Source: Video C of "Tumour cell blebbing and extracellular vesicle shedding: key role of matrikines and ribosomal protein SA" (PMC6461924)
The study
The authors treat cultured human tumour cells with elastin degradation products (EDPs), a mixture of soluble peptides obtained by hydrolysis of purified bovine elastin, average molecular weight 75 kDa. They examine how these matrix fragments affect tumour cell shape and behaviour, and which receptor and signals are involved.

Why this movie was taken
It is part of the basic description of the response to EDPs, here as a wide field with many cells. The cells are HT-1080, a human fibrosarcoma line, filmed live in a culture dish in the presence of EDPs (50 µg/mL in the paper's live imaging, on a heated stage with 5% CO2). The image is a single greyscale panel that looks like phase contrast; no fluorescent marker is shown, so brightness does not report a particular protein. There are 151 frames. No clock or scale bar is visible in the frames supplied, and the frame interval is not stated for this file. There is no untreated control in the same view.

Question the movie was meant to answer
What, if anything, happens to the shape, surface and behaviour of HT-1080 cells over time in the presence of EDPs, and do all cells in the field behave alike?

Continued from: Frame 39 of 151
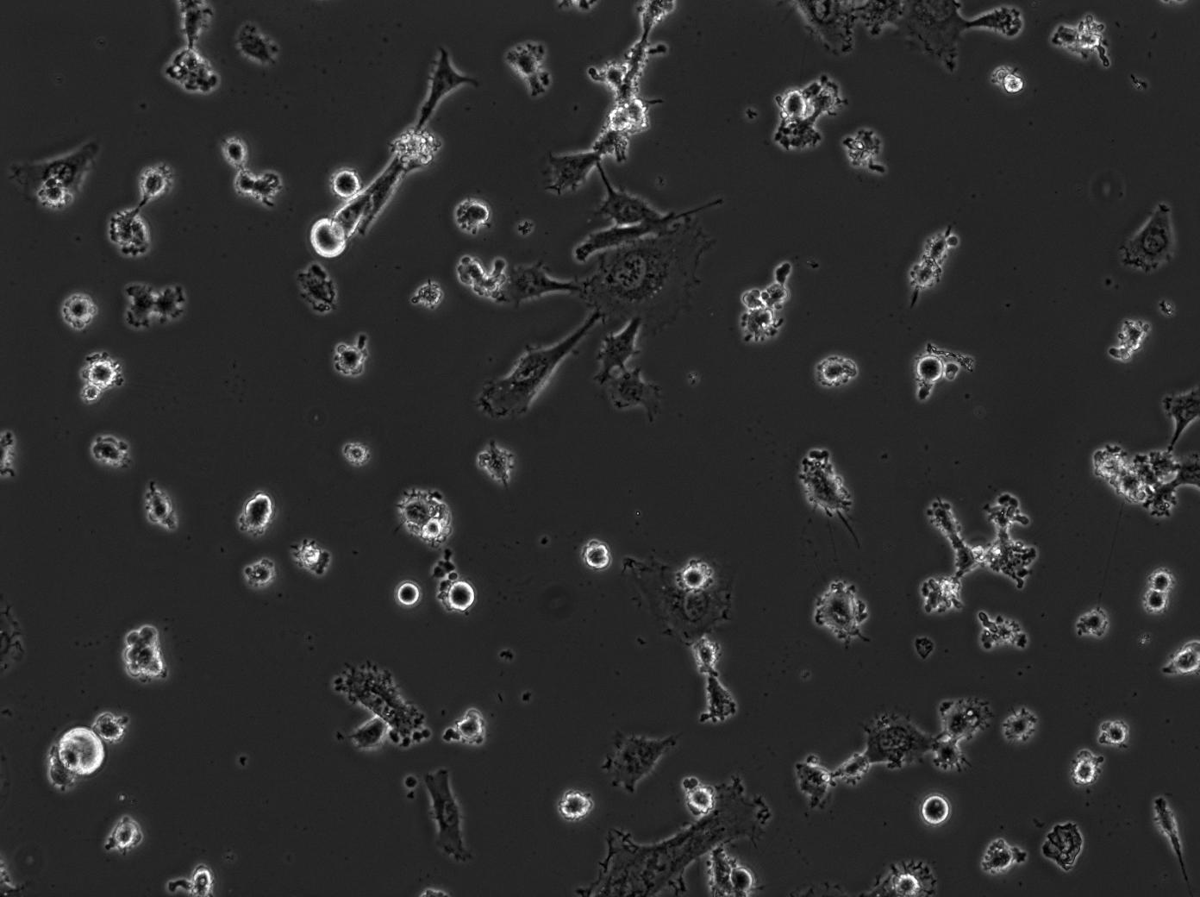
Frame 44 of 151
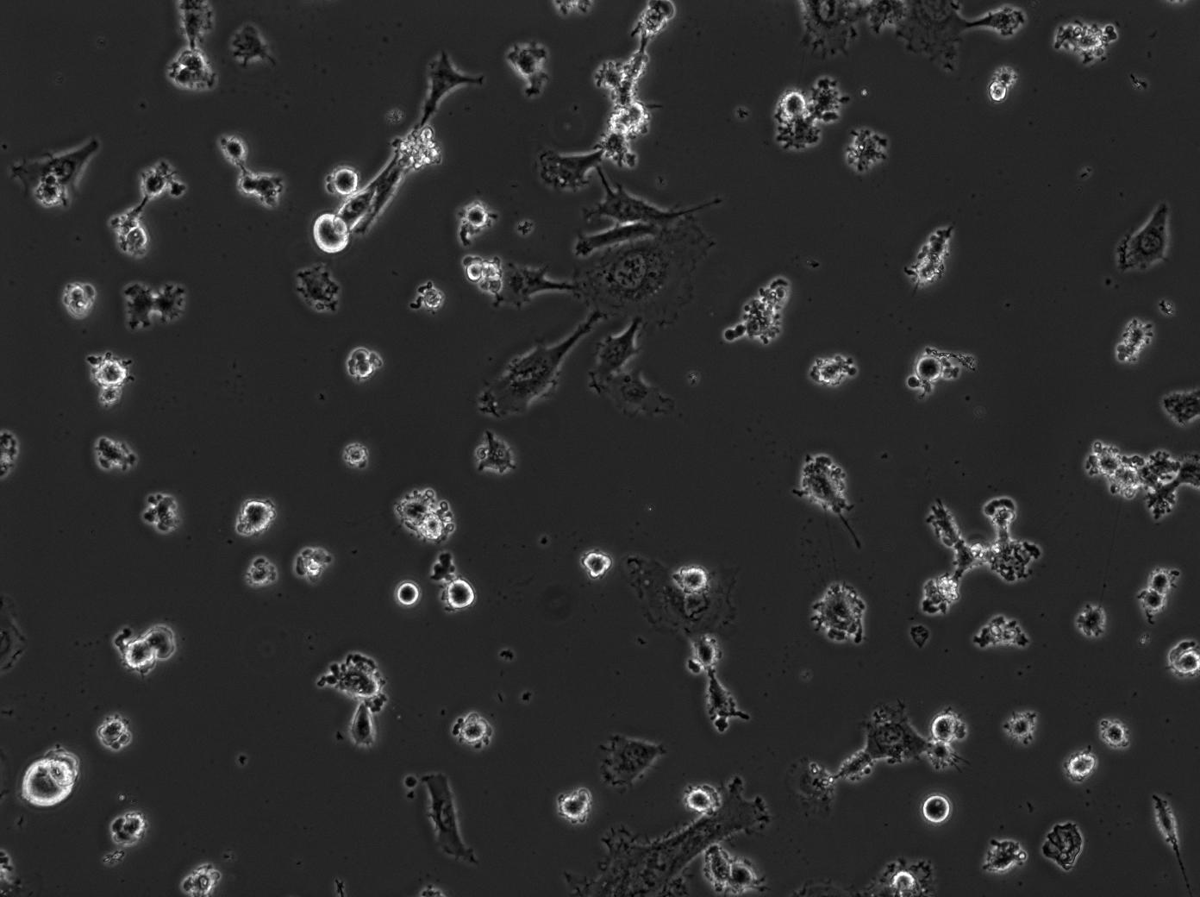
Contractile collapse and recovery now run close together in the same cell. The long, blebbing cell at lower left holds its length for one interval, then collapses in the next into a compact bright body. Its small flat neighbour is drawn into a teardrop, still joined at its tip, so the contact outlasted the larger cell's anchors and probably carried its pull. Over the following frames the collapsed cell pushes out broad clusters of blebs, so its cortex remains active. At the right edge, the triangular cell loses its stalk to the bright cluster and shortens.

Other cells recover: the left end cell of the lower-right chain thins and spreads, even as a partner at the other end rounds, so linked neighbours are not in the same state.

The giant sphere shifts and wobbles as lobes appear on successive sides of it. That still suits cargo jostled by an attached blebbing cell, but the lobes could be the sphere's own blebs. The lobed cell above it keeps reshaping nearly in place, and the central sheet holds.

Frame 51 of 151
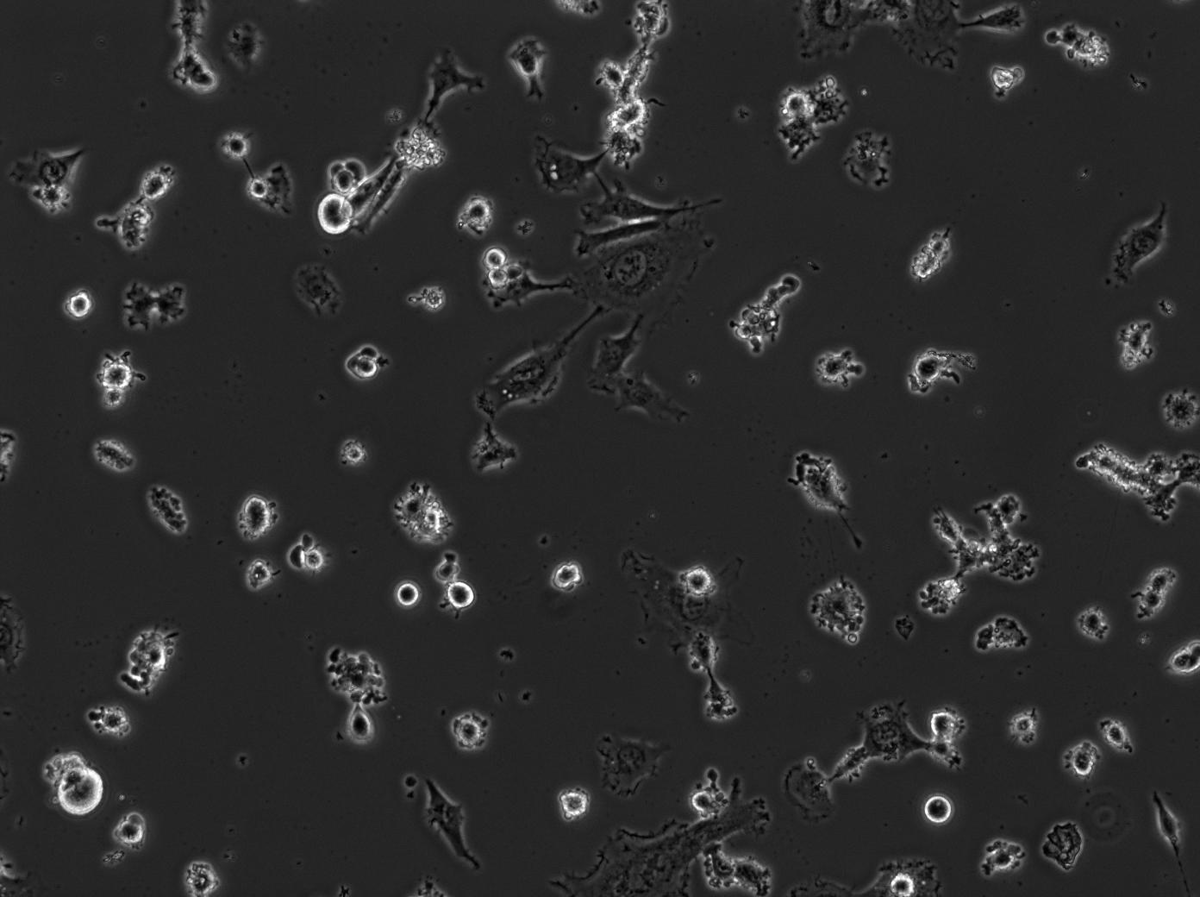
Recovery is prominent in this interval, although blebbing continues beside it. The lower partner of the thinly tethered pair at upper left spreads into a fan, the oval cell below the two-cell sphere group flattens and darkens, and the blebbing cell below the upper-right cluster thins. The flat slab near the bottom narrows into a pointed spindle, suggesting polarity is being rebuilt. Below the central group, a small triangular cell reaches the elongated cell above it, so contacts can form as well as break. These changes need working adhesion and probably renewed actin protrusion.

The lobed cell above the giant sphere rounds, throws out long lobes, then lengthens under many smaller blebs. Its cortex probably detaches in more, smaller patches, still without clear travel. The right-edge triangular cell meanwhile completes its rounding.

The sphere now swings around a distinct blebbing partner, favouring attached cargo over blebs of its own. The central sheet holds.

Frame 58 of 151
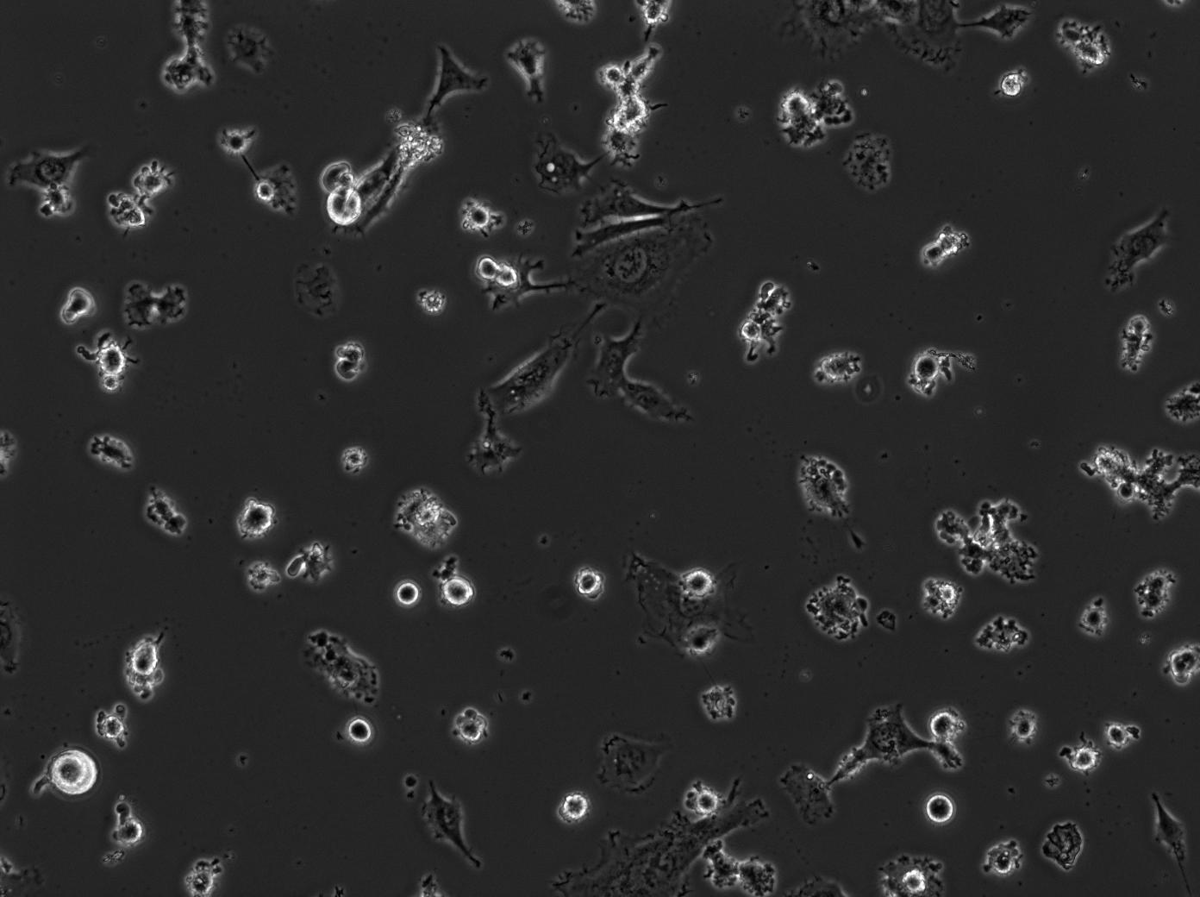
Contacts now give way in several places, and what follows depends on the cell. At lower left, the thread joining the teardrop to the blebbing cell that collapsed earlier is lost midway through the interval. The teardrop relaxes into a smooth sphere, while its former partner lengthens, flattens and darkens over the next few frames, still fringed with blebs. That cell has now spread, collapsed and begun to respread, strong support for a reversible contractile state. Losing the link may have freed it to spread, but the order alone cannot prove this.

Under the broad cell at lower centre, the link between the two small cells beneath it snaps in one step: the lower cell becomes a knobbly ball, and its partner is left as a rounded body on the sheet above. The tailed cell right of centre keeps blebbing while its tail thins to a thread, but the foot of the tail stays fixed to the dish, so adhesion there withstands the pull. A bleb-covered cell leaves its cluster.

The giant sphere's partner is now mostly hidden, probably beneath or above it; engulfment cannot be judged here. The central sheet holds.

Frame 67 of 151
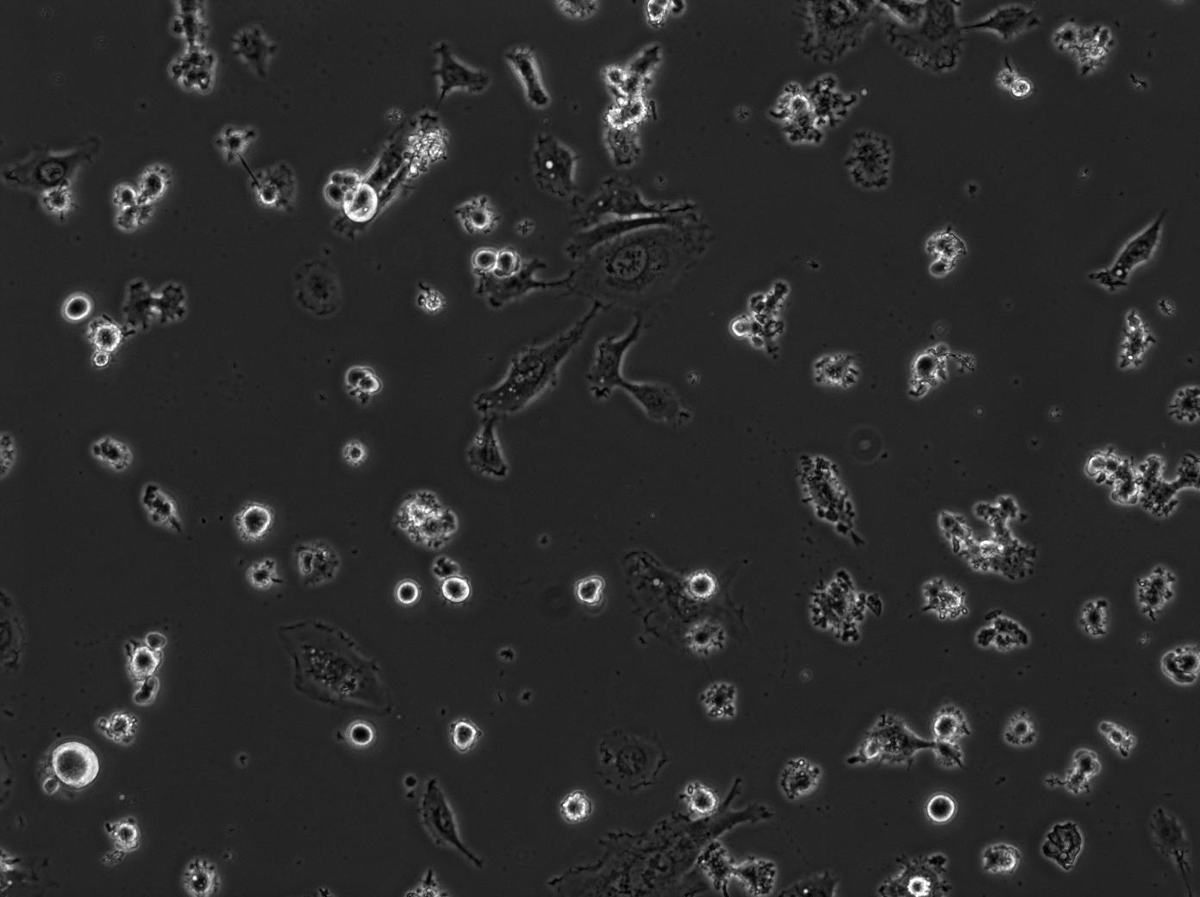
Several cells now complete the switch from blebbing to spread or polarised states. The lower-left cell that had collapsed and lost its teardrop neighbour loses most of its blebs within the first few frames and flattens into a broad, thin sheet with its granular interior exposed. The oval cell below the upper-left sphere group stays just as thin. The ragged cell at upper right becomes a smooth spindle, and the small cell beneath the central group draws out into a smooth triangle. Spreading with loss of blebs suggests firmer cortex attachment, renewed adhesion and probably lower contractility.

Recovery is not permanent: in the lower-right chain, the left link fails abruptly midway, the star-shaped cell shortens, and within two frames the previously spread end cell rounds again under blebs. Two other blebbing cells end as smooth, rounded bodies, so bleb loss alone does not mean recovery.

Left of the central group, one cell's large lobe shifts from side to side around its body, resembling the circus blebs known elsewhere, with little net travel. The central sheet holds, although the slender cell above it pulls in its tip.

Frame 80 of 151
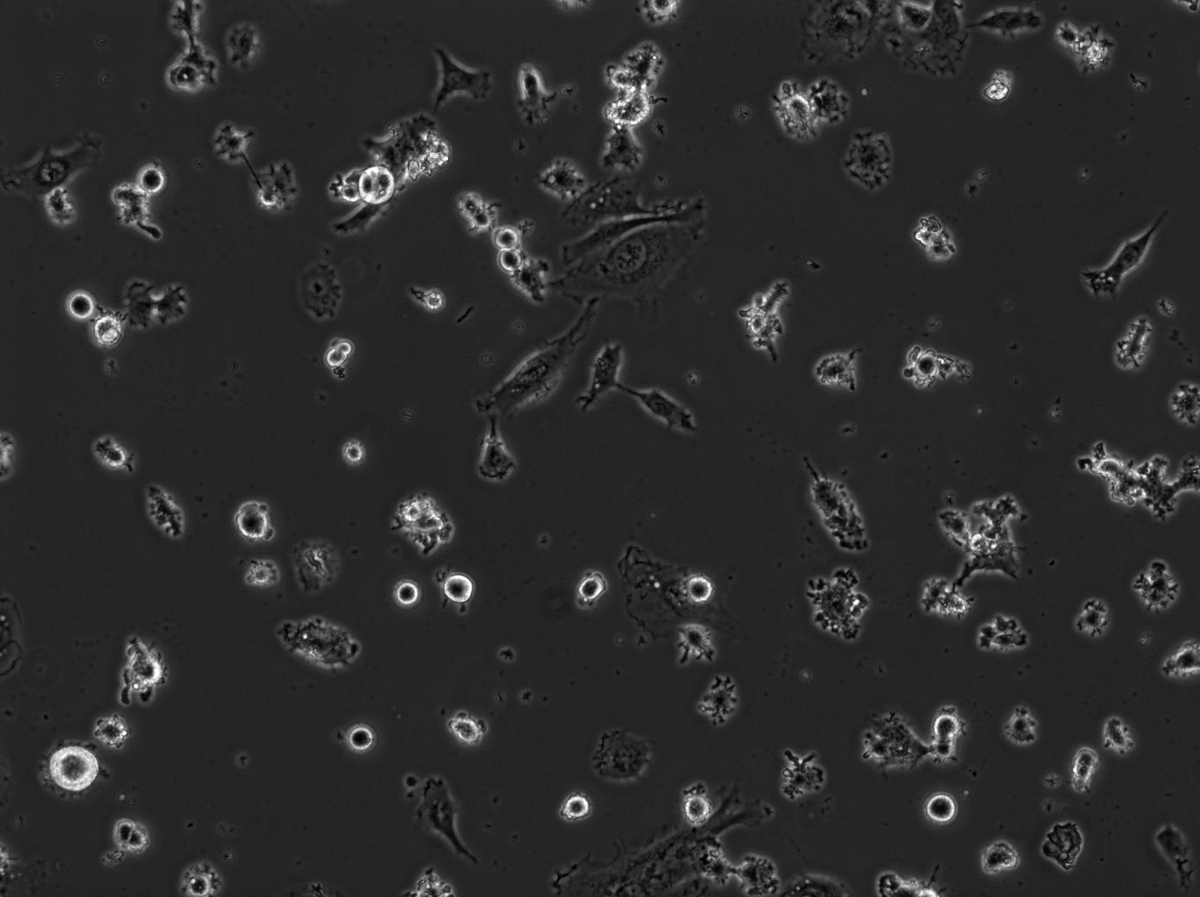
Recovery proves temporary: a cell that had just finished respreading contracts again, so these cells appear to cycle between spread and blebbing states. The broad sheet at lower left stays thin for the first part of the interval, abruptly draws in, and within two more frames is a compact oval covered in blebs, probably because tension again exceeds what its adhesions can bear. The flatter cell near the bottom centre also shortens, while the star-shaped cell at lower right stays short and keeps putting out lobes.

Anchorage around the central sheet is failing. The two-sphere cell beside it loses its extended process late and becomes a blebbing body, still carrying its spheres. The forked cell below withdraws its upper arm, leaving two narrower bodies joined by a strand. The sheet itself holds.

Against this trend, the right-hand cluster spreads a flat extension to a neighbour. Left of centre, a small cell extends and retracts a beaded lobe, confirming that its cortex remains active.

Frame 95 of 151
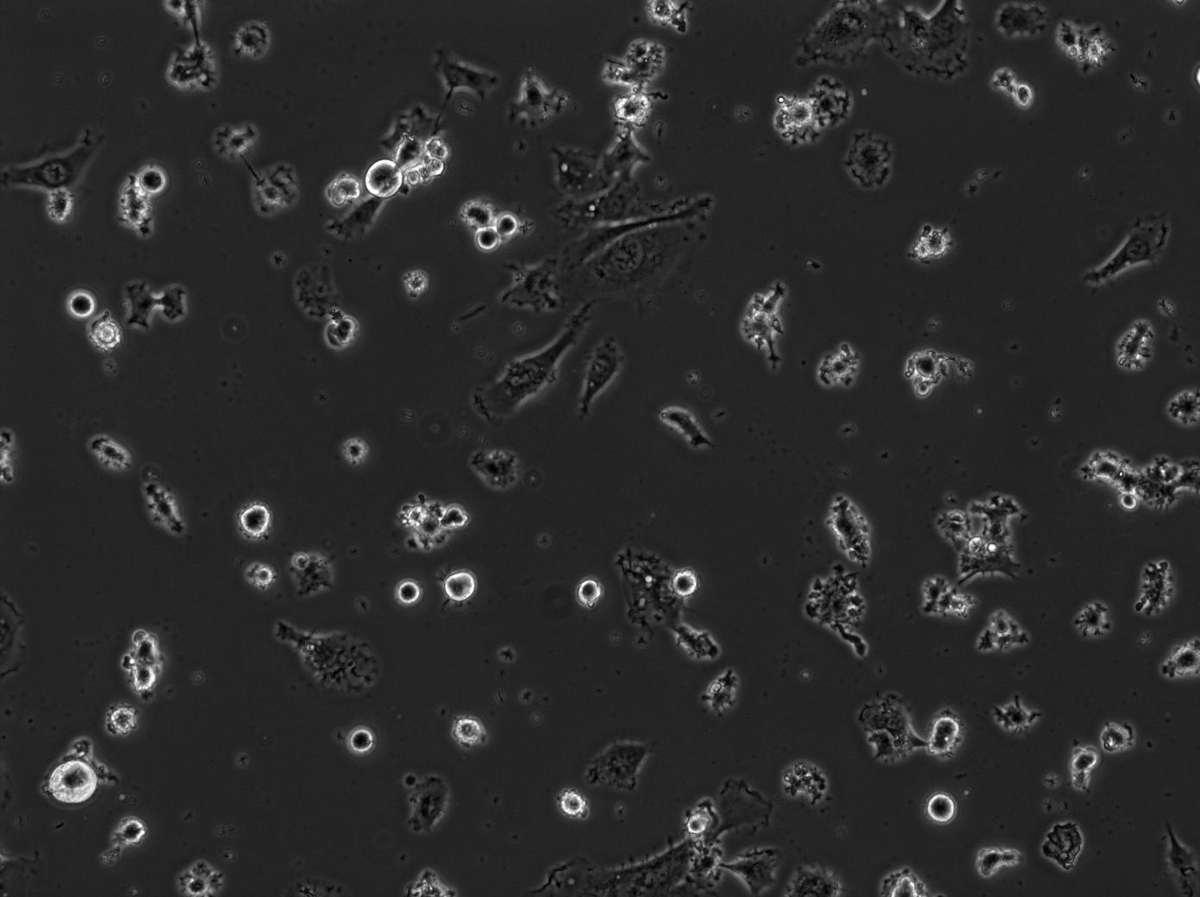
Loss of contact now leads to opposite outcomes. Beside the central sheet, the blebbing cell that carried two spheres spreads into a flat, ragged body early in the interval, while the spheres separate from it and end up against a neighbouring blebbing cell. This strengthens the cargo interpretation and shows that its earlier collapse was reversible. The two narrow bodies below stay linked until late; then the strand fails, one remains a smooth spindle, and the other shortens and brightens, probably recoiling under its own tension. Whether they were two cells or daughters finishing division cannot be told.

At lower left, the contracted oval gradually spreads again with a narrow extension, supporting repeated cycling. The narrow arms of the large bottom cell give way to a broad, thin fan, probably through actin protrusion with new adhesion. The pointed spindle at lower left instead withdraws its tail and becomes a short, ragged body, but it stays flat and does not bleb up, so losing polarity need not mean full contraction.

Lobes reappear around the giant sphere, so its partner was probably hidden rather than engulfed. The central sheet holds.

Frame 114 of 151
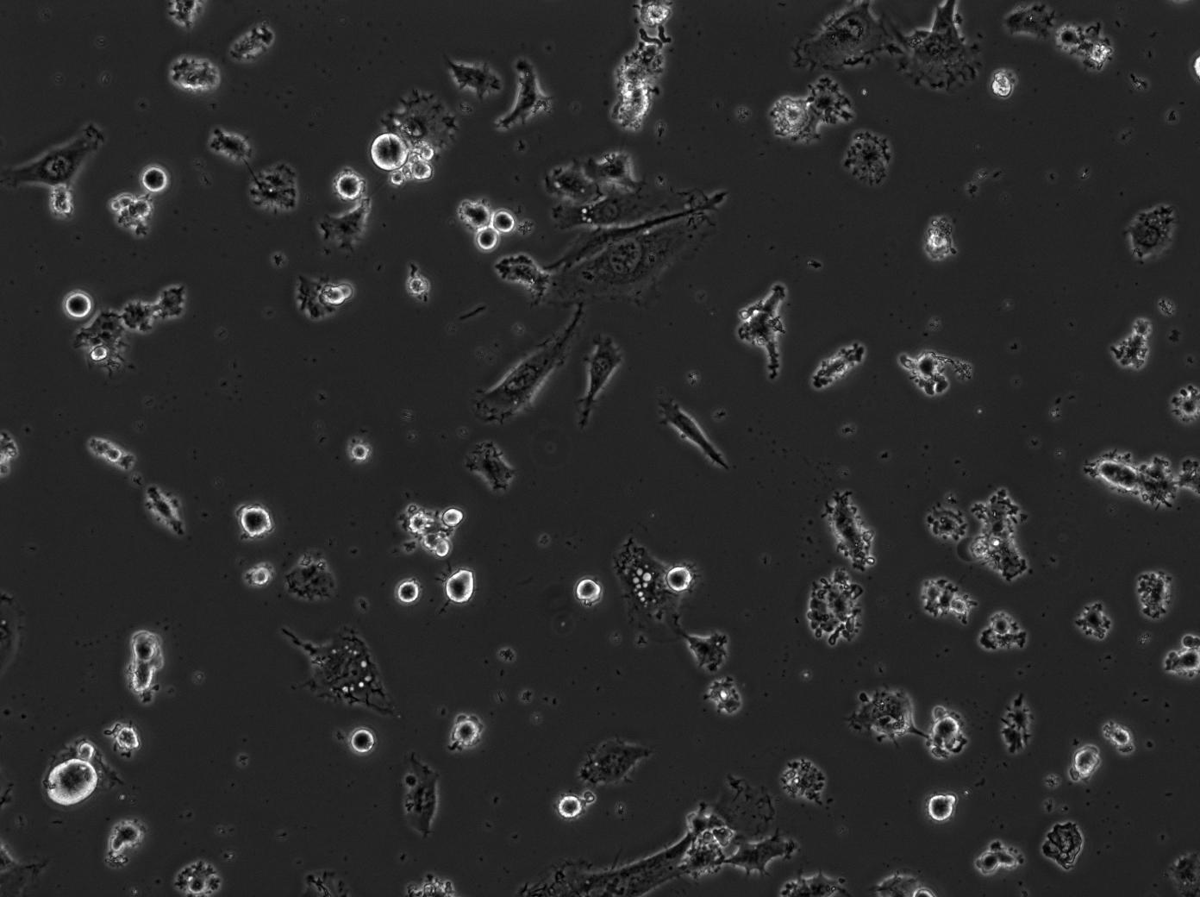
Respreading continues, and flattened cells reveal more of their interior. The repeatedly cycling cell at lower left broadens into an angular sheet. Its phase-bright vesicles become conspicuous in a single step late in the interval, when the whole field also comes into sharper focus, so most were probably there already; a few then grow brighter. The flat cell carrying a sphere at lower centre shows clear vesicles from early in the interval. They could be fluid-filled endosomes, perhaps macropinosomes, but lipid droplets or stress vacuoles are equally possible.

Other cells rebuild adhesion: the blebbing body beside the paired lobes at left flattens over several frames until it meets them, and a compact rod below the central group steadily lengthens into a smooth spindle, suggesting restored polarity.

Contraction continues elsewhere. The ragged cell that had respread beside the central sheet compacts again under blebs, the right-hand spindle shortens early, and the body of the large bottom cell narrows behind its thin fan. The link from the upper chain to the central group fails, leaving rounded bodies on either side. Later, the flat cell below the bright sphere in the upper cluster withdraws its attached end in one step. The central sheet holds, so states still differ between neighbours.

